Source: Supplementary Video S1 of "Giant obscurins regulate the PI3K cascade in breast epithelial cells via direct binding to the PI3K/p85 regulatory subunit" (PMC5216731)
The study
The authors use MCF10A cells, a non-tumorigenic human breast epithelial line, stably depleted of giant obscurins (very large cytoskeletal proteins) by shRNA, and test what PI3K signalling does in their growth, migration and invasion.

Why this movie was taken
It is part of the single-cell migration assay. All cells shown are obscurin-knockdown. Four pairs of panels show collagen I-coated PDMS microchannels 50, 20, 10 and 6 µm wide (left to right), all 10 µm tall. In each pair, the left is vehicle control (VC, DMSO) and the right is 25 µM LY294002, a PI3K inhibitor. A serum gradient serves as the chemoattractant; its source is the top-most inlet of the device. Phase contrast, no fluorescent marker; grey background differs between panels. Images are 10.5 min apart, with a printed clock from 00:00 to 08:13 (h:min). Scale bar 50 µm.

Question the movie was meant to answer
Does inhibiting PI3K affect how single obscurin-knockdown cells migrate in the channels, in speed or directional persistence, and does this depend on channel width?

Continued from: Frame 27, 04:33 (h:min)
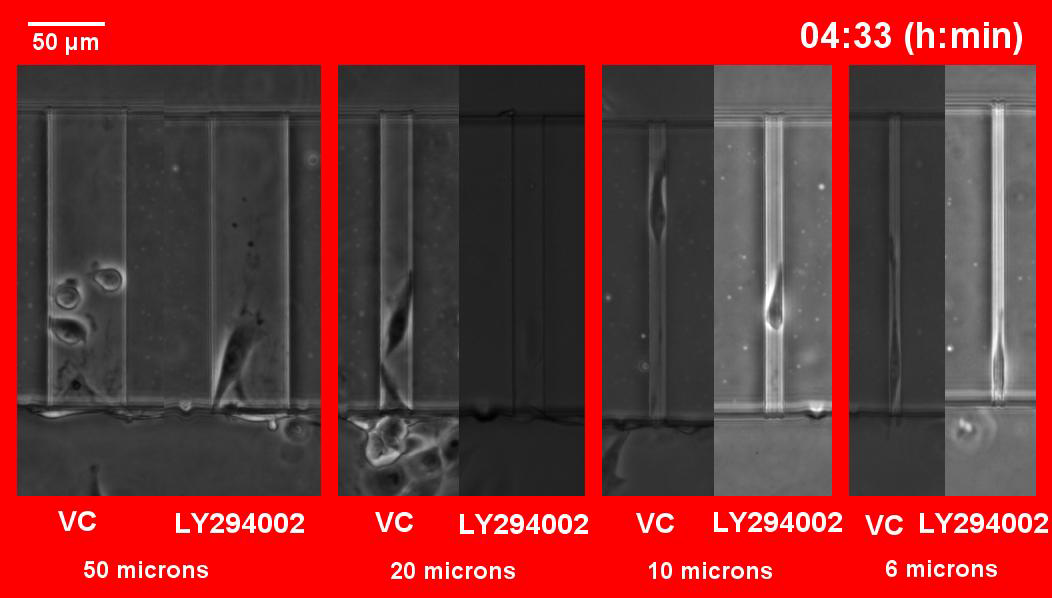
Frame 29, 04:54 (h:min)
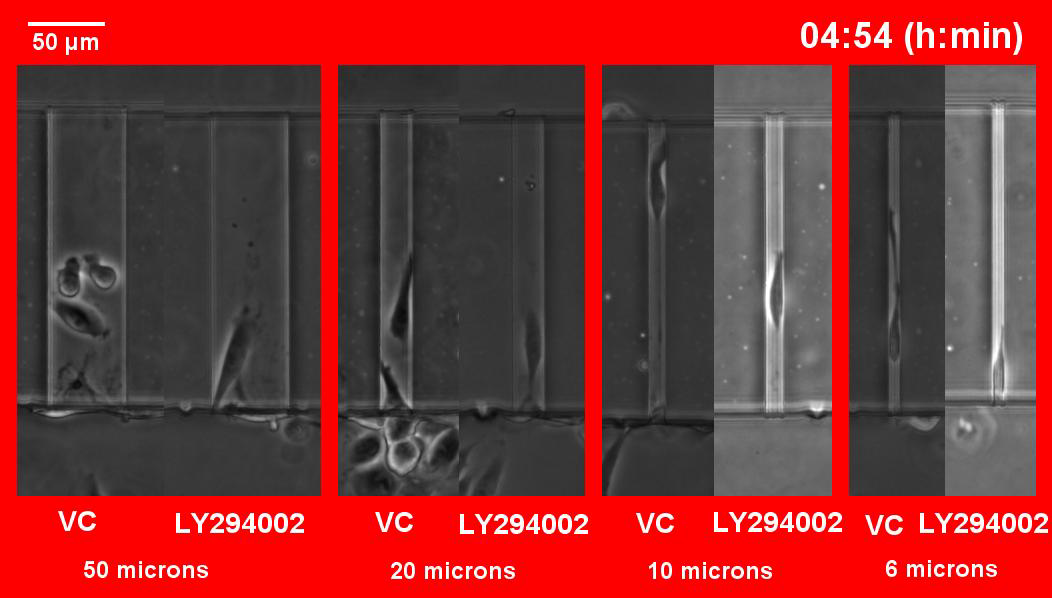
The 6 µm control cell shows the clearest change: it finally frees its rear from the entrance. Its blunt back pulls about 30 µm inside while its slim front gains roughly 15 µm, so the long-standing lag of the body has been overcome, probably by rear adhesions letting go under myosin tension. The treated 6 µm cell remains at the entrance, its tip drawing back slightly.

The 20 µm control advances front and rear by about 10 µm each, but its tail retracts first and its front extends later, widening the gap to the cell behind. The 10 µm control leader climbs another 10–15 µm and nears the outlet.

In 50 µm, the control follower rises about 10 µm and meets the stalled leader, while the third cell leaves the side wall and elongates obliquely, further weakening lasting contact repulsion.

Under LY294002, the 10 µm teardrop re-stretches into a spindle with only a small rear gain, continuing its inchworm-like cycle. Recovered contrast shows the 20 µm cell as a spindle with a thin tail toward the entrance; the 50 µm cell stays anchored.

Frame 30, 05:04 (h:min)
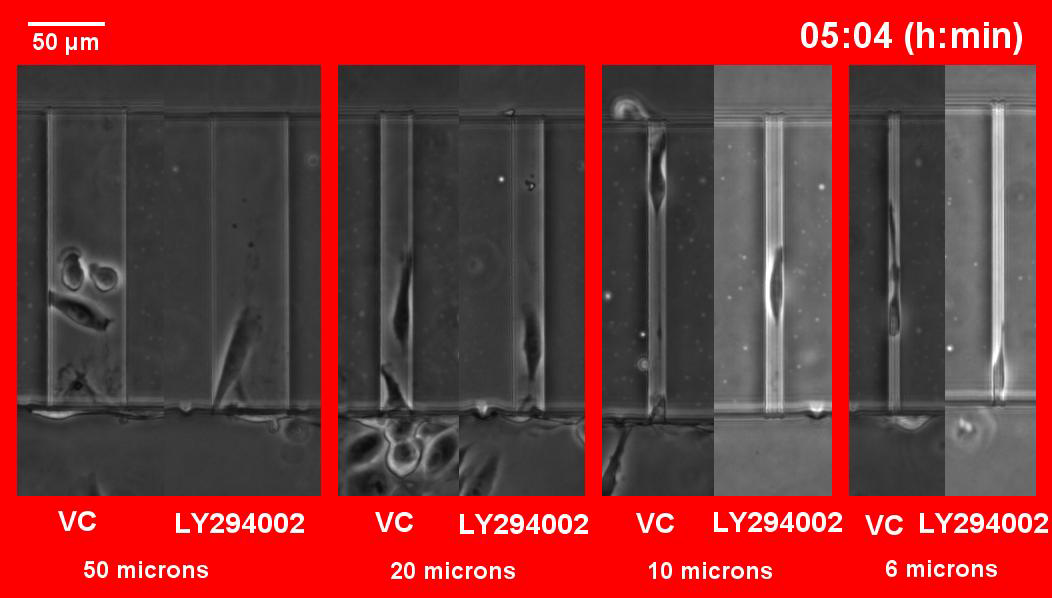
The 6 µm control cell is now contracting its way forward: its blunt rear advances another 15 µm or so while its slim front gains under 5 µm. Once the entrance adhesions released, the rear kept moving, as expected if stored tension and myosin pull it in faster than the front extends. The 10 µm control leader moves front and rear by about 4–5 µm, and another cell noses in at its entrance.

PI3K-inhibited cells still translocate at middle widths. The 10 µm cell's rear rises about 6 µm and its front about 4 µm. The 20 µm cell creeps up about 4 µm with its tapered rear clear of the entrance, although better contrast exaggerates this release. The 50 and 6 µm treated cells remain anchored, so any drug effect is not a uniform arrest.

In 50 µm, the third control cell stretches across the channel to the side wall, while the two rounded cells ahead stay stalled. The 20 µm control leader also pauses.

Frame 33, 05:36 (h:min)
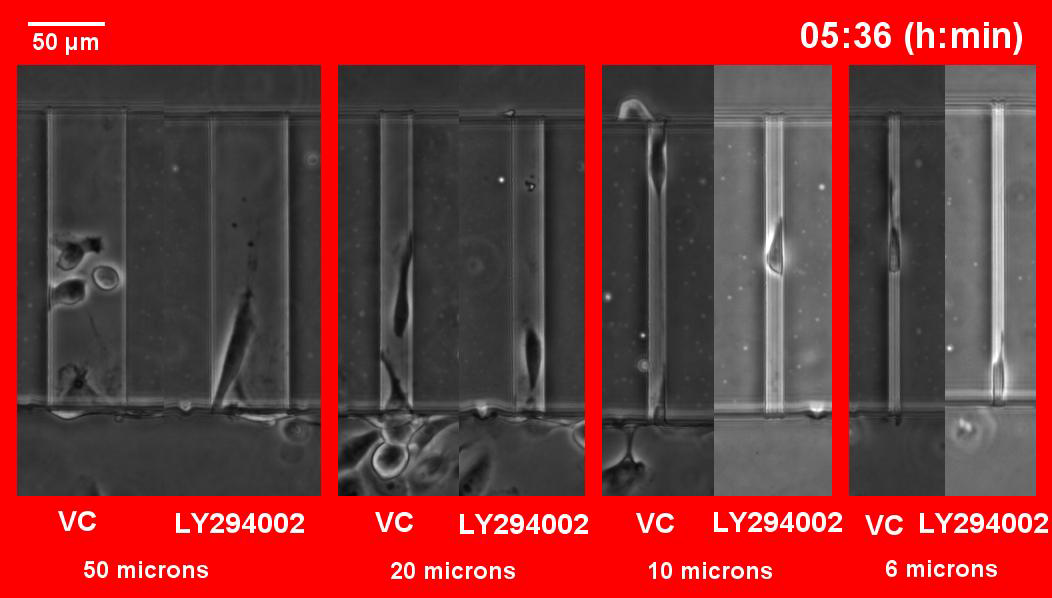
The strongest movement comes from rear retraction, with and without PI3K inhibition. The 6 µm control cell's rear advances about 40 µm, more than half of it in the last 10 minutes, while its slim front gains roughly 15 µm, as expected if adhesions yield abruptly under tension. The treated 10 µm cell draws its rear up about 30 µm, quickly at first and then slowing, but its front also gains a steady 20 µm, so this is real translocation. The 10 µm control leader's rear rises only about 10 µm, but its front has reached the outlet, where a neighbouring cell sits beside the exit, so this is not a fair comparison of speed.

In 50 µm, the rounded follower respreads, sends out a front and overtakes the original leader, which stays round and stalled. The third cell contracts against the side wall, leaving a thin thread, probably a retraction fibre. The 20 µm control elongates from its front.

Under LY294002, the 50 µm cell extends about 8 µm from a fixed base, the 20 µm cell slips back about 10 µm at its front and 5 µm at its rear, and the 6 µm cell stays put. The drug's effect thus varies between cells.

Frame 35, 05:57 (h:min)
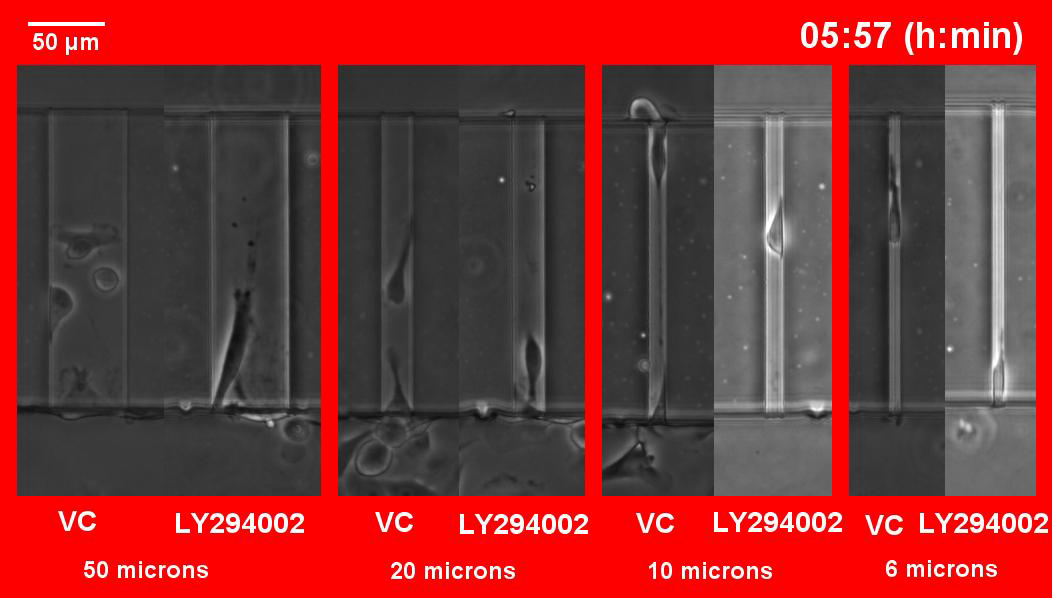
The PI3K-inhibited 10 µm cell continues to travel, its rear rising about 12 µm and its front about 10 µm, so it no longer just alternates stretch and contraction. Protrusion and rear release can evidently stay coupled under LY294002, probably through residual Rac and Rho-driven myosin.

Rear retraction dominates in two controls. The 20 µm cell shortens from spindle to teardrop as its rear climbs about 20 µm, mostly in the last 10 minutes, against 5–10 µm at its wall-hugging front, consistent with rear adhesions letting go under tension. The 6 µm rear also gains about 20 µm, its front a little less. The 10 µm control creeps at the outlet.

In 50 µm, the respread control cell flattens its front across the channel, perpendicular to the gradient, while the wall-bound cell contracts; unconfined protrusion is thus poorly aligned.

The treated 50 µm cell blunts and forks its tip over a fixed base, the 20 µm one slips back about 5 µm after a brief advance, and the 6 µm one holds still.

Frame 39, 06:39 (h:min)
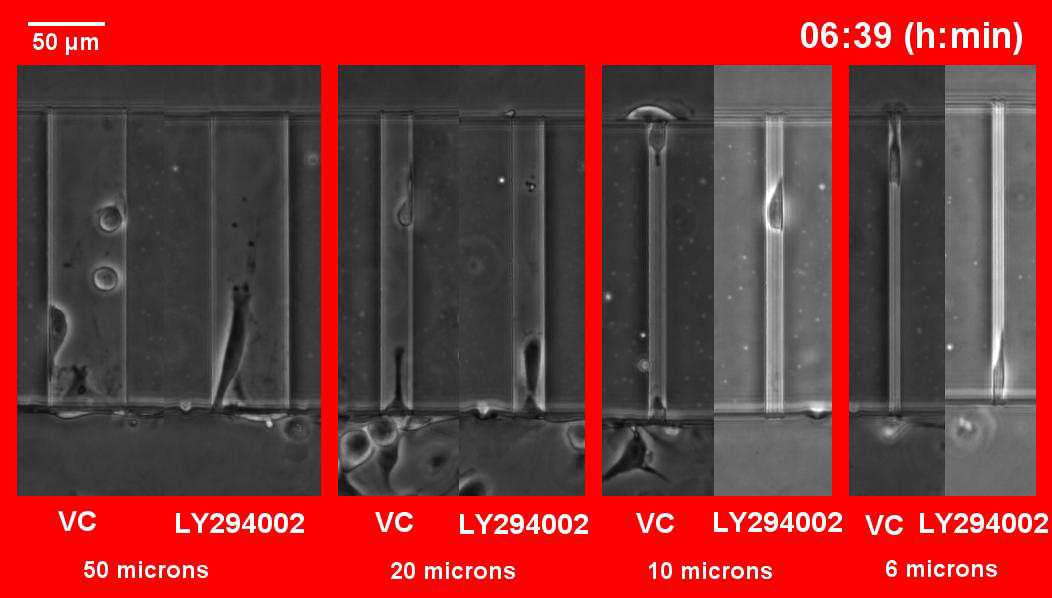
The confined control cells now make their longest run, with front and rear working together. In 20 µm, the leader's rear climbs about 50 µm in 42 minutes, in steady steps with one slower one, while its wall-hugging front gains roughly 30–35 µm. The 6 µm cell advances over 30 µm to the outlet, slowing as it arrives. The 10 µm leader pulls up its rear mostly in the last 20 minutes, while the neighbouring cell slides across its outlet; a faint ruffle beyond may be the leader's own front, so crowding could be delaying its exit. A second cell there backs toward the entrance.

Under LY294002, the 10 µm cell gains about 15 µm, then stalls. The 20 µm cell advances, slips back nearly 15 µm and recovers, for almost no net gain, so its protrusions probably fail to hold traction. The 50 and 6 µm cells stay anchored.

In 50 µm, the cell that overtook stretches across to the opposite wall, then rounds up abruptly there, about 20 µm farther up. The wall-bound cell slides back about 15–20 µm, so even uninhibited cells lose persistence without confinement.

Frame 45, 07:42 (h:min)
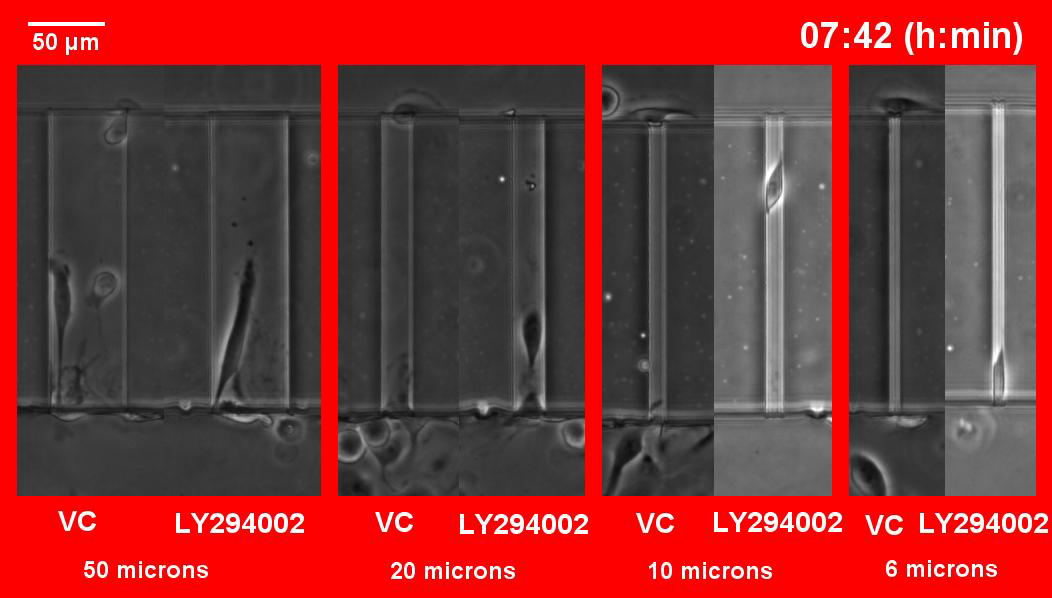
The control cells now convert chemotaxis into arrival, while PI3K-inhibited cells remain inside their channels. The 6 µm control fans out over the outlet before its rear leaves, and the 10 µm leader draws in its last portion and flattens outside its own as the neighbouring cell rounds up and moves aside. The 20 µm control contracts into a compact body at its outlet and already spreads a fan beyond it. In 50 µm, the overtaking control cell climbs about 55–60 µm along the side wall, its round body following a pointed process on that wall, showing that confinement on all sides is not required for persistence. The original leader stays round at the same depth, then becomes a teardrop, while the cell on the opposite wall elongates upward.

Under LY294002, the 20 µm cell frees its rear and gains roughly 15–20 µm, ending its near-stationary cycling. The 10 µm cell gains only about 10–12 µm. The 50 µm cell resolves its forked tip and extends about 15 µm from a fixed base; the 6 µm tip retracts about 10 µm. Protrusion and release persist, but productive coupling looks weaker in these few cells.

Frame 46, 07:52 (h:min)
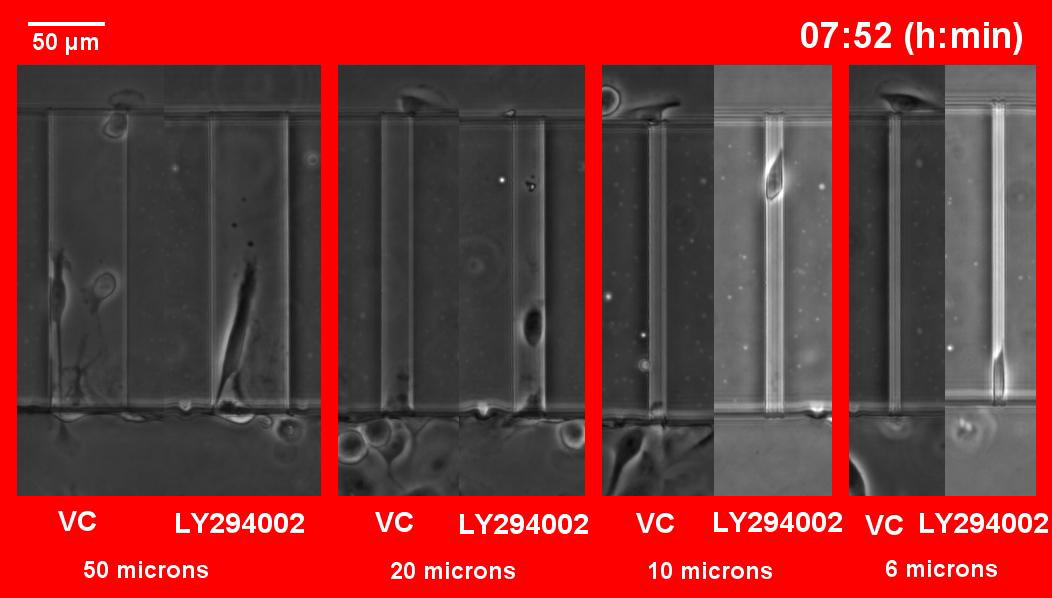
The control cells that reached their outlets are now spreading out of confinement. The 20 µm leader pulls the last of its body out of the channel and flattens in the serum-side reservoir behind the fan it had already opened there. The 10 µm cell draws out a longer lateral process, and the 6 µm cell broadens beyond the exit. Freed from the walls, they probably build new collagen adhesions and lamellipodia in whichever direction has space. In 50 µm, the leading control cell's body gains only about 5 µm, but it enlarges a broad ruffled front beyond the outlet, while the wall-bound cell narrows against its side wall and its tip creeps up.

Under LY294002, rear retraction again leads. The 20 µm cell pulls its tapered rear up about 12 µm, with under 5 µm gained in front, and becomes a compact oval. The 10 µm cell's rear rises about 8 µm and its front about 5 µm, so it has not stalled. The treated 50 and 6 µm cells remain anchored, again showing that the response varies between cells.

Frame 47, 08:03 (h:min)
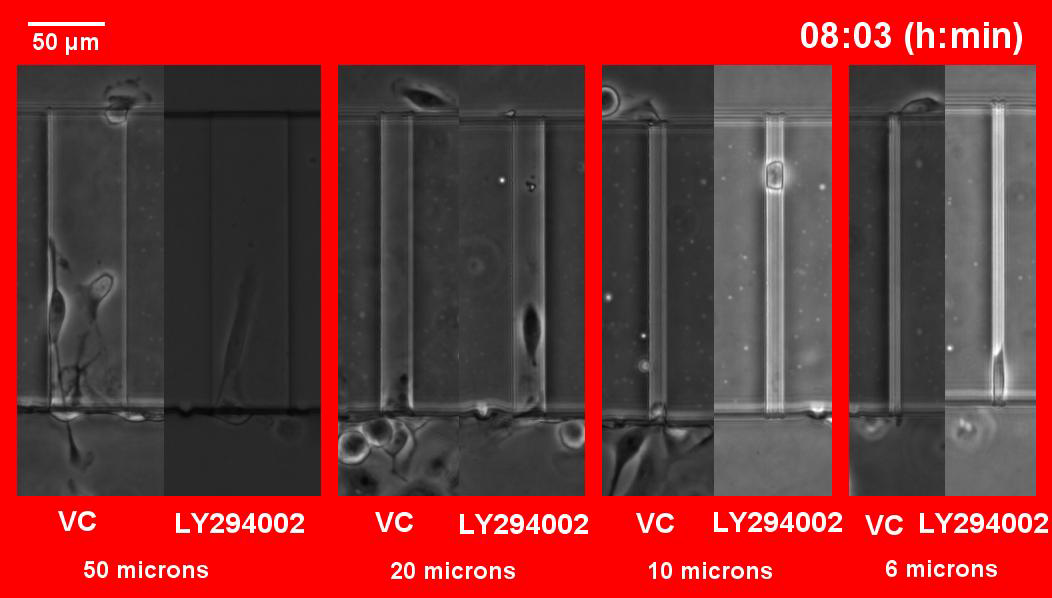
The PI3K-inhibited cells lose front-rear shape rather than gain ground. The 10 µm cell pulls its front back about 6 µm as its rear rises by a similar amount, turning a spindle into a bright, compact plug with no net travel. Adhesion loss under cortical myosin tension would do this; entry into mitosis is possible, but no division is visible. The 20 µm oval regrows a thin tail about 12 µm toward the entrance while its front holds, so only its rear retraction is partly reversed. The 6 µm cell stays anchored, and the 50 µm cell apparently does too, though dim contrast hides its edges.

The controls that exited now migrate away. The 20 µm cell draws its broad front into a spindle clear of the outlet, the 6 µm cell shifts sideways, and the 10 µm cell withdraws its lateral process. In 50 µm, the leader squeezes about 10 µm farther, its body now straddling the outlet. The wall-bound cell stretches into a slim spindle, its tip gaining about 8 µm over a long, still-attached tail, while the teardrop cell only elongates.

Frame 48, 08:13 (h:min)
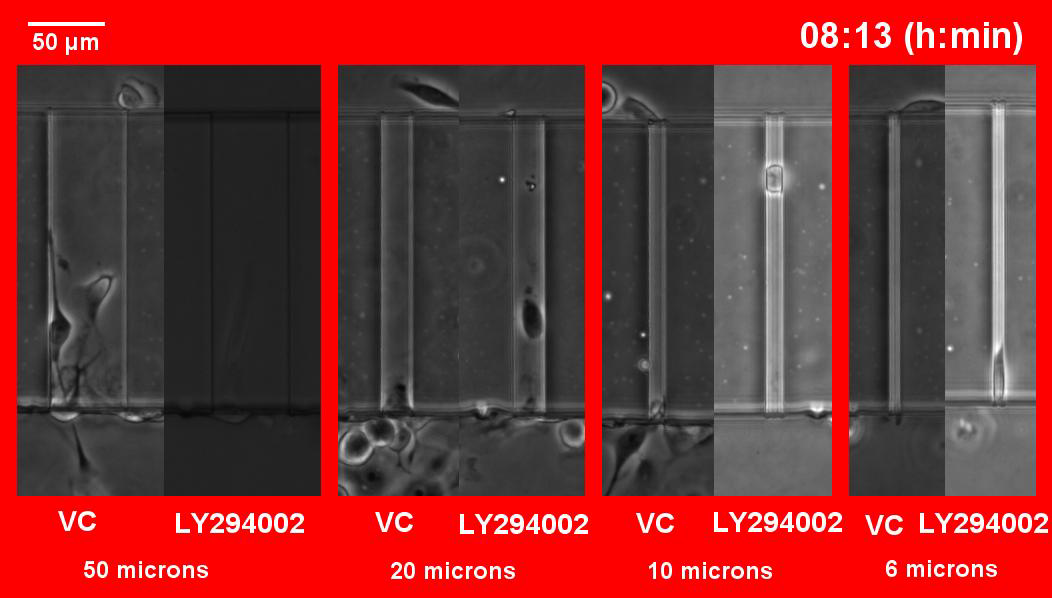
The fourth control channel now delivers a cell to the serum side: in 50 µm, the cell that overtook the original leader pulls its remaining portion out of the channel and rounds up in the reservoir with a ruffled skirt. The 20 µm control leader moves a little farther off as a spindle, and the 6 µm one flattens along the outlet edge. Behind them in 50 µm, the wall-bound cell gains about 5–7 µm at its tip while its body thickens and slides back roughly 10 µm, so protrusion is not yet hauling the cell forward. The teardrop, the original leader, broadens its head without advancing.

Under LY294002, the 20 µm cell retracts its regrown tail by about 18 µm and gains about 5 µm in front, so it keeps its ground. The 10 µm plug slips back slightly, undivided, and the 6 µm cell stays anchored; lost contrast hides the 50 µm one. No treated cell has been seen to exit, consistent with PI3K helping protrusions hold and convert into persistent travel, though one field per condition cannot establish that or its dependence on width.

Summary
Obscurin-depleted MCF10A cells enter collagen-coated channels and crawl toward serum by extending a front, gripping collagen and releasing the rear. Probably actin assembly drives the front; rear release may owe as much to weak adhesion as to myosin, since obscurin loss lowers RhoA activity (PMC4226704) and traction (PMC5589558). Up to about 02:00, cells of both groups mostly build fronts, except one 50 µm control that draws in its rear. From 02:16, controls turn this into travel. The 10 µm leader's front reaches its outlet around 05:04–05:15, but it leaves only about 07:21, with a neighbour lying across the exit. The 6 µm cell's rear lags until 04:33–04:54, then catches up, and it exits around 07:42. The 20 µm leader runs from 05:46 and reaches its outlet by 07:42. In 50 µm, the first leader stalls, rounded, from 04:01; the follower overtakes it, climbs a side wall after 06:39 and exits by 08:13. PI3K-inhibited cells still protrude and retract. The 10 µm cell travels about 140 µm in pulses, then becomes a plug. The 20 µm cell nets about 30–40 µm after 02:48, after losing about 20 µm between 05:04 and 06:18. The 6 µm cell extends about 40 µm by 02:58, then withdraws almost all of it. The 50 µm cell stretches to nearly 100 µm without freeing its base.

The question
The movie answers partly. One cell exits each control channel by 08:13, whereas no treated cell does, suggesting that PI3K helps protrusion become sustained travel rather than being needed for protrusion itself. The 10 µm pair is closest. From 02:48 to 05:04, while both have channel ahead, the control's rear advances about 70 µm and the treated one about 40 µm. The treated cell draws level only after the control is at its outlet. Persistence is harder to judge: the treated 20 and 6 µm cells lose ground, but wide-channel controls also turn, stall and slide back. Width dependence is unresolved. Treated travel is greatest in 10 µm, and neither extreme frees its rear for lasting travel, but there is essentially one followed cell per condition. Lost contrast hides the treated 50 µm cell at the end. In the companion movie with another PI3K inhibitor, BKM120, treated cells in the 20, 10 and 6 µm channels also fail to exit in 13:49 while controls reach the outlets. Tracking many cells is needed.

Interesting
First, the 6 µm control cell's rear lags for hours, then advances about 30 µm in 21 minutes (04:33–04:54) and about 40 µm between 05:04 and 05:36. Its bulky body had cleared the entrance by about 03:40, so nuclear entry could explain the early delay but hardly the last hour; stubborn rear adhesions fit better. The jump is clear, its cause a guess. Labelling the nucleus and paxillin, with and without ROCK inhibition, would test this.

Second, the runners share a form: in 20 µm and later in 50 µm, a round control body follows a thin process pressed along a side wall, and the treated 10 µm cell often looks similar. One wall may thus be enough to guide a cell: the 50 µm follower, wandering before, climbs about 55–60 µm once on the wall (06:39–07:42). I am fairly sure of the behaviour, less of the mechanism. Imaging actin and adhesions beside collagen-free walls would test it.

Third, the treated 10 µm cell stops as a bright plug at 08:03, about 30 µm short of its outlet. Lost adhesion or early mitosis could explain it. A BKM120-treated 10 µm cell in the companion movie stays a similar plug for about 12 hours, too long for mitosis, which leans me toward lost protrusion and grip, though these are different cells. Longer imaging with a histone marker and drug washout would distinguish them.

